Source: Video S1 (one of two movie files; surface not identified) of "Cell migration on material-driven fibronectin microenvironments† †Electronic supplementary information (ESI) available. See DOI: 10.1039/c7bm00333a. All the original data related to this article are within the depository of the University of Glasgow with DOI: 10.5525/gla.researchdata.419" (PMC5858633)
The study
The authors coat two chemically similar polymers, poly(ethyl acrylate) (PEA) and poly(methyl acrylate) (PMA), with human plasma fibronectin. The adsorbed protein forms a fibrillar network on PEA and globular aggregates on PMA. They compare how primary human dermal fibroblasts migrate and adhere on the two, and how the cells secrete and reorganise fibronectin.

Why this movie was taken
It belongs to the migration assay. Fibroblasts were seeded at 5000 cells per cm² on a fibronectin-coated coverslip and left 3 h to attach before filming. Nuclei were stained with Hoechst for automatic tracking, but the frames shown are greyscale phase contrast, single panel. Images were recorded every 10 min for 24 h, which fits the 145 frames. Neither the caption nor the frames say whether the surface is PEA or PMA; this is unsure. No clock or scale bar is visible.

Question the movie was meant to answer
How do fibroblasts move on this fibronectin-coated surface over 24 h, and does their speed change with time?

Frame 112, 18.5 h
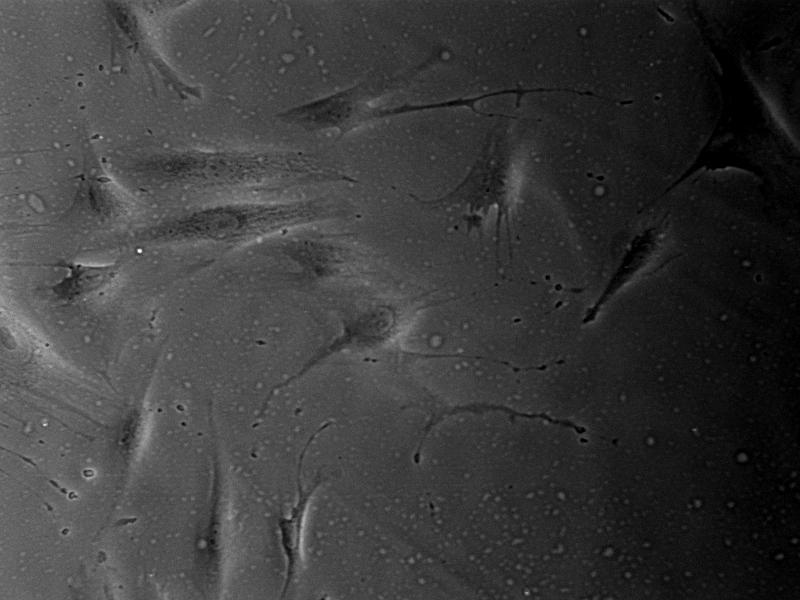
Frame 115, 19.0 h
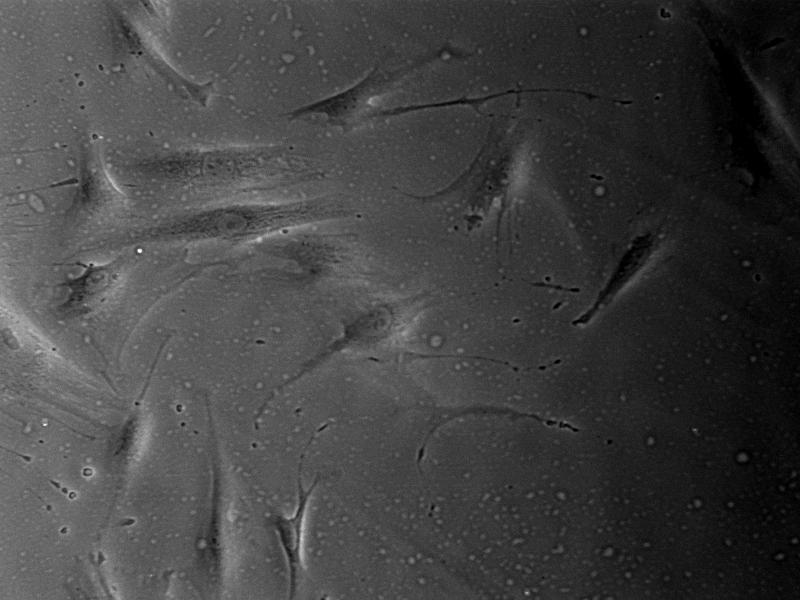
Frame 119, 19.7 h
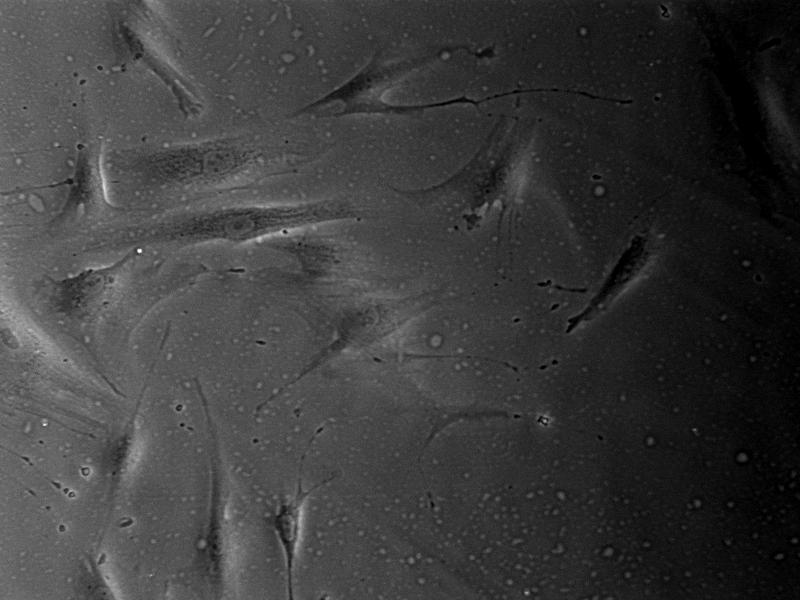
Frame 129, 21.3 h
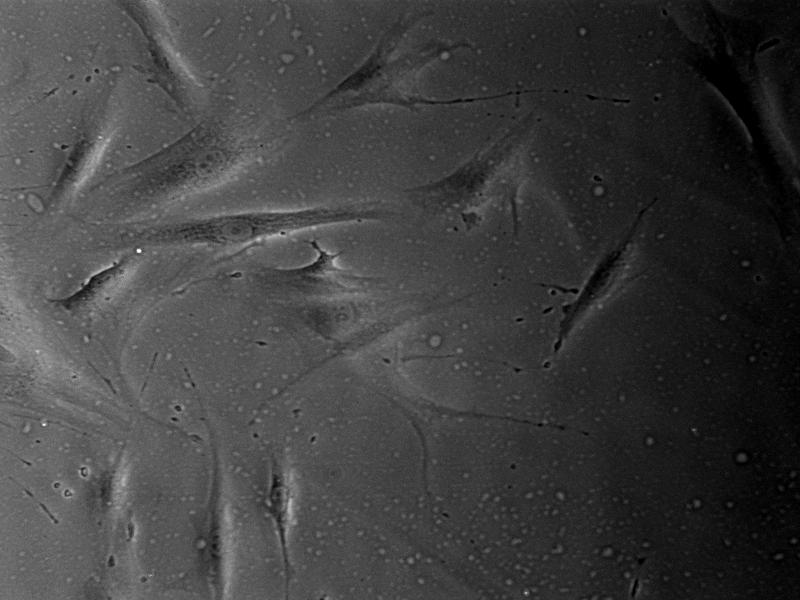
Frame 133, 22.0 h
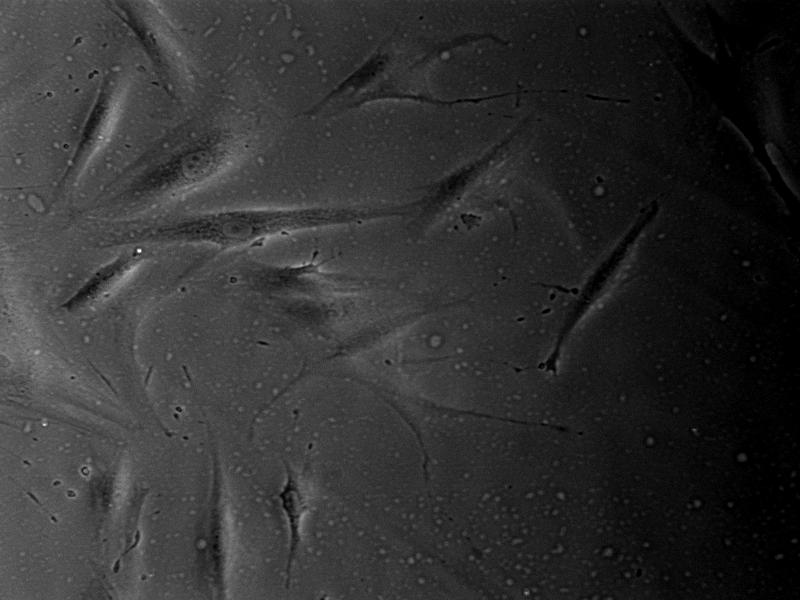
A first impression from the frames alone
One fibroblast repeatedly contracts and respreads in place, at intervals of roughly two to three hours. Frames: this cell is drawn in behind a sharp bright margin at 18.5 h and flatter by 19.0-19.7 h. It is a dark-edged rod at 21.2-22.2 h and pale and flat by 22.8 h, abruptly scalloped at 23.3 h and flat again at 24.0 h. The body hardly travels. The notes treat these as separate reversals, but together they look like a recurrent cycle. Established: adherent cells can show cyclic actomyosin contraction, for example through RhoA feedback or calcium. Inference: this may be an oscillating contractile state that pulls repeatedly on the same adhesions and fibronectin without producing migration. Three contractions are too few to prove periodicity, and the intervals are unequal.

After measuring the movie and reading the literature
One fibroblast's rear edge retracts in steps
Over six hours one skin fibroblast sharpened and drew in the same edge three times, but the cell shifted away from that edge overall instead of pulsing in place, and three episodes are too few to show a rhythm.

What the movie cannot decide comes first. Three events in one cell give two intervals, so a rhythm can be neither shown nor excluded. I had used autocorrelation against it, but evenly spaced simulated pulses of the observed sizes also failed that test, so I withdraw it. Nothing in the movie reports contractility, adhesion or fibronectin.

The episodes are real. In one continuously followed cell, edge contrast peaks at 18.7, 21.3 and 23.3 h, while fixed specks do not follow and the worst lighting glitch leaves no peak. They differ in form: at 18.0 h a margin gives way between two frames and leaves a thin fibre; from about 20.5 h the body slowly narrows to a rod; at 23.3 h the margin scallops abruptly by a few pixels. Dark area drops in two of the three.

Where the first reader is wrong is 'in place'. At the onset of all three events, and at all three thresholds, the cell's upper-left side loses more area than it gains. That margin ends about 48 pixels further to the lower right, and the large widening before the third event is on the opposite side. This is how a fibroblast shifts and turns: one side lets go, the other spreads.

The fit is not perfect. Midway through the second event the upper-left side regained part of its loss, and the high-contrast narrowing then came from the lower-right side. Between the second and third events it retreated without any sharpening. Sharpening and stepping are therefore only loosely linked, and I put this explanation at about 70%. That adhesions release under actomyosin pull is inferred.

Is the cell special? Five of eleven neighbours show two or more edge peaks in the same window and two show three or more, but the latter two tracks are imperfect. Among six sound tracks none has three, so this cell is among the more active. One compact neighbour seen directly does sharpen repeatedly while travelling. In the other movie one of seven tracked cells, poorly spread, does so. One of nine neighbours clearly shares one of the three events, a weak lead.

The paper plots population speed only, and its Fig. 2a places this movie on globular fibronectin. Irregular, abrupt retraction is described in print as ordinary for fibroblasts. I judge this one more example of a known behaviour, with an oscillator unproven rather than excluded.

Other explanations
1. Cell-autonomous contractile oscillator of 2-3 h (first reader): about 10%. For: three episodes; onset spacings 2.5 and 2.8 h; dark area falls in 2 of 3; partial NW recovery in f125-131; 0 of 6 well-tracked neighbours has three peaks. Against: overall displacement; three different forms and durations; only one peak above 0.03 in f15-112 of the same track, although a second cell lay against it for part of that time. Periodicity untestable here.
2. Retraction set off by contact or pull from neighbours: about 15%, possibly acting within the best explanation. For: 1 of 9 neighbours (y264,x299) shares event 2 (r=0.48, above all 44 circular shifts); 1 of 9 more (y443,x116) has r=0.26, p=0.02. Against: nine comparisons, chosen after looking; shared in 1 of 3 events; the adjacent oval cell gives r=0.00.
3. Focus, lighting or alignment artefact: about 3%. Against: speckle controls.
4. Different cells confused: about 2% for f112-145; unbroken track, largest step 10 px.

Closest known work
Nearest, opened: PMC10881163, which states that fibroblasts migrate discontinuously with 'irregular, abrupt retractions' of a narrow trailing edge, and that mesenchymal tail retraction often appears passive, through adhesion release. Same: abrupt, irregular retraction in fibroblasts. Differs: the paper's subject is keratinocyte Cdc42; our margin is broad and partly lateral, and event 2 is slow. Left as new: nothing established, only one more example on FN-coated PMA.
PMC7380942 (passages opened): intermittent RhoA bursts and rear retraction when a GTPase wave reaches the rear (1518 s in the model); differs in timescale and uses biosensors.
PMC11378911 (passages opened): excitable Rho in protrusion-retraction cycles of endothelial cells, 25-s sampling.
PMC13192779 (passages opened): fibroblasts switch traction-force states over hours; measures force, not recurrent edge sharpening.
PMC4167701, PMC4766498: not opened, search abstracts only.

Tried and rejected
Autocorrelation as evidence against a rhythm: withdrawn, because it fails its own positive control.
Neighbour count corrected. At prominence 0.05, f91-145, 5 of 11 neighbours have two or more peaks and 2 of 11 have three or more (y265,x618: 6; y550,x289: 3). Several tracks are poor: y193,x75 moves 221 px; y334, y265 and y101 have gaps; y550 has a 24-px step. Of the six sound tracks (upper oval, y165, y264, y170, y443, y548), 2 have two peaks and 0 have three, which goes against calling this cell ordinary by number of events. Its largest prominence (0.15) is matched by y264 (0.16). I viewed y550: it does repeatedly sharpen and scallop while travelling. 
A looser threshold with an 80-px window mixed cells and was replaced. x alignment is noisier than y (up to about 1.5 px). No micron scale, so speed was not converted.

